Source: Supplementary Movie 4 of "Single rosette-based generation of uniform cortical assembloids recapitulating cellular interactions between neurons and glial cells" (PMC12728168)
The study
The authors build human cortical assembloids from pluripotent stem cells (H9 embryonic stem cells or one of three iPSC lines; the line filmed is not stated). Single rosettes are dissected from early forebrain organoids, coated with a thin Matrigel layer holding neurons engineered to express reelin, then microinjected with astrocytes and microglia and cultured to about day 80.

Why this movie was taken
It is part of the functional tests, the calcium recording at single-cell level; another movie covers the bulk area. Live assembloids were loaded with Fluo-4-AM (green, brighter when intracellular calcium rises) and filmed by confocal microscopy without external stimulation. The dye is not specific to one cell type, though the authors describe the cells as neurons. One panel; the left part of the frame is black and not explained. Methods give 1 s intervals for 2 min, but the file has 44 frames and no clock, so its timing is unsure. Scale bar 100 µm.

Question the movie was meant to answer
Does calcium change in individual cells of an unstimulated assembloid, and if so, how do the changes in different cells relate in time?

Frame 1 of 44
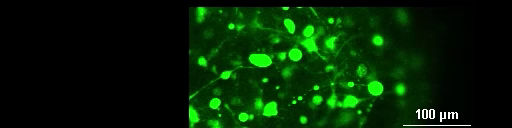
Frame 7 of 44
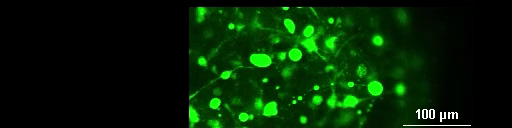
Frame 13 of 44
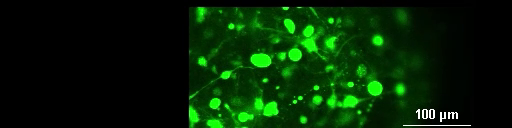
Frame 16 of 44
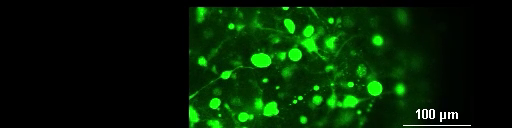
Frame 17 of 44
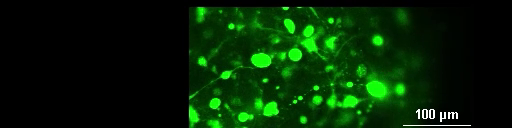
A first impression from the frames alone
The oval body slowly rounds, discharges at its roundest, then snaps back to nearly its starting footprint. Seen: over 27 frames the body goes from about 34 by 20 µm to about 27 by 22 µm. Nearly all of this comes from one end, which draws in by roughly 5–6 µm while the other end hardly moves. At frame 28, in one step, a haze erupts and the withdrawn end is saturated again at almost its frame 1 position. The later outline (about 35 by 18 µm, same tapered corner) resembles frame 1 more than frame 27. Inference: this looks like one turn of a load-and-release cycle, with slow rounding by cortical contraction or osmotic inflation, then sudden failure and relaxation. Swell-burst cycles are known in osmotically stressed lipid vesicles. If it is a cycle, the frame 1 shape could itself be the aftermath of an earlier discharge. Only one turn is visible, and saturation means the outline is a threshold contour.

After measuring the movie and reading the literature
A cell rounds up, flares, then stretches again
In a calcium movie of lab-grown human brain tissue, one bright oval cell (one of three that flared) slowly drew in one end and rounded up, then within one frame lit up with a surrounding glow while the withdrawn end reappeared where it had started; the cause is untested and a repeating cycle is not shown.

What cannot be tested comes first. The movie has no dye for membrane damage, no depth, and its bright cells are saturated. So whether this cell burst, and what made it round, stays open. The full sequence is seen in one of three flaring cells, once.

What is seen is solid. Over 27 frames an oval body shortens from 33.6 to 26.4 µm and widens from 18.6 to 22.0 µm, at every threshold tried. One end travels about 5 µm at a steady pace; the other hardly moves. Pixels along its path darken one after another, and the edge does not steadily widen, as expected of a moving boundary. The field does not drift. Eight of ten non-flaring neighbours keep their shape; one rounds slightly without flaring.

At frame 28 a glow appears and the withdrawn end is back within 0.1 pixel of its start. Pixels along the lower edge go dark despite the added light, so the shape itself changed. The return is partial: the other end does not clearly match, and at two of three thresholds the body ends longer and thinner than it began. At the lowest threshold residual glow hides the thinning.

My best reading, about 40%, is a stressed or dying cell that rounds, becomes leaky and relaxes along its old axis. Its glow recovers least of the three events. Yet two measurements speak against leakage. The glow stops widening after one frame, unlike freely spreading dye, and estimated volume loss changes sign with threshold. An intact cell with a calcium surge and a shape change (30%) remains close behind, and the paper's own figure shows large flares as ordinary activity. Two overlapping cells (20%) would explain the exact footprint. A repeating cycle is not shown: one turn, not closed.

There is no repeat elsewhere. The frame 17 cell's rounding is no larger than in control bodies. The bulk movie has no comparable flare, with a detector that found full-strength injected flares in 40 of 40 trials, but it is too coarse to show rounding.

The paper reports calcium surges and plots intensity only. Rounding before loss of membrane integrity is known, most closely in ferroptotic macrophages imaged with a calcium dye, and swell-burst cycles are known in lipid vesicles. What is left as new is small: one end of one cell returning to where it started. If such events are cell death, they could be counted as calcium activity, but that too is untested.

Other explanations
1. Calcium surge in an intact cell together with a real shape change (about 30%). FOR: the other two events look like surges, with processes lighting, one a frame after the soma; the halo does not keep spreading; Fig. 3c shows similar flares. AGAINST: slowest and least complete recovery of the three. Brightening alone is excluded by the lost bottom-edge pixels.
2. Two overlapping bodies, one collapsing while a second of fixed footprint lights up at frame 28 (about 20%). FOR: exact left-end match; only the left end returns; flare mainly above and right; edge blurrier after frame 28 than before. AGAINST: columns darken in sequence with no steady widening of the edge before frame 28. At 1.5 µm pixels this is not decisive.
3. Focal tilt of this body, codec or saturation artefact (about 8%). AGAINST: drift 0.2 px or less, most neighbours stable, same trend at three thresholds. Tilt cannot be tested without z-stacks.
4. Repeating load-and-release cycle (about 2%). AGAINST: one turn only; right end and width do not return at 2 of 3 thresholds.
Escaping dye filling a matrix pocket left by the retracting end is a version of the best explanation, also untested.

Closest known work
NEAREST: PMC10987646 (opened, passages). Ferroptotic macrophages: raised cytosolic calcium, cell rounding, then loss of membrane integrity; swelling then rupture; Fluo-8 peaks and then falls rapidly. Same order of rounding then loss of integrity, with a calcium dye. Differs: treated macrophages, tens of minutes to hours, vital dyes used, calcium rises before rounding, no return of the withdrawn edge in the passages read.
PMC6294780 (opened, passages): necroptotic macrophages round up before losing membrane integrity; pyroptotic cells rupture suddenly after swelling. Differs in cell type, 3 min sampling, no re-extension described in the passages read.
PMC3720895 (opened, passages): pulsed U937 cells swell, rupture and shrink abruptly. Differs: no re-elongation.
PMC4197780 (opened, passages): repeated swell-burst cycles with partial solute release in lipid vesicles. Differs: synthetic and repeated.
PMC6739638 (opened, passages): similar Fluo-4 imaging of cerebral organoids, no such event in the passages read.
PMC5640625 (search listing only): astrocyte calcium waves by gap junctions and ATP; bears on neighbours brightening only.
LEFT AS NEW: only the one-frame return of the withdrawn end to its starting position, in one cell.

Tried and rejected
Drift: 0.2 px or less. Repeated frames: none. Re-ordered loop: difference outside the active cells is smaller for 27-28 (4.9) than 44-1 (6.3). Pure brightening at frame 28: rejected by lost saturated pixels. Uniform dimming of the left end: disfavoured, columns darken in sequence. Pure inflation from frame 1: disfavoured for frames 1 to 10. Freely spreading dye cloud: not shown, spread stops after one frame. Volume loss after the flare: dropped as a claim because its sign depends on threshold. Second rounding cell at frame 17: dropped as a repeat because its change is within the control range. Closed cycle: not supported. Repeat in Movie 3: none.

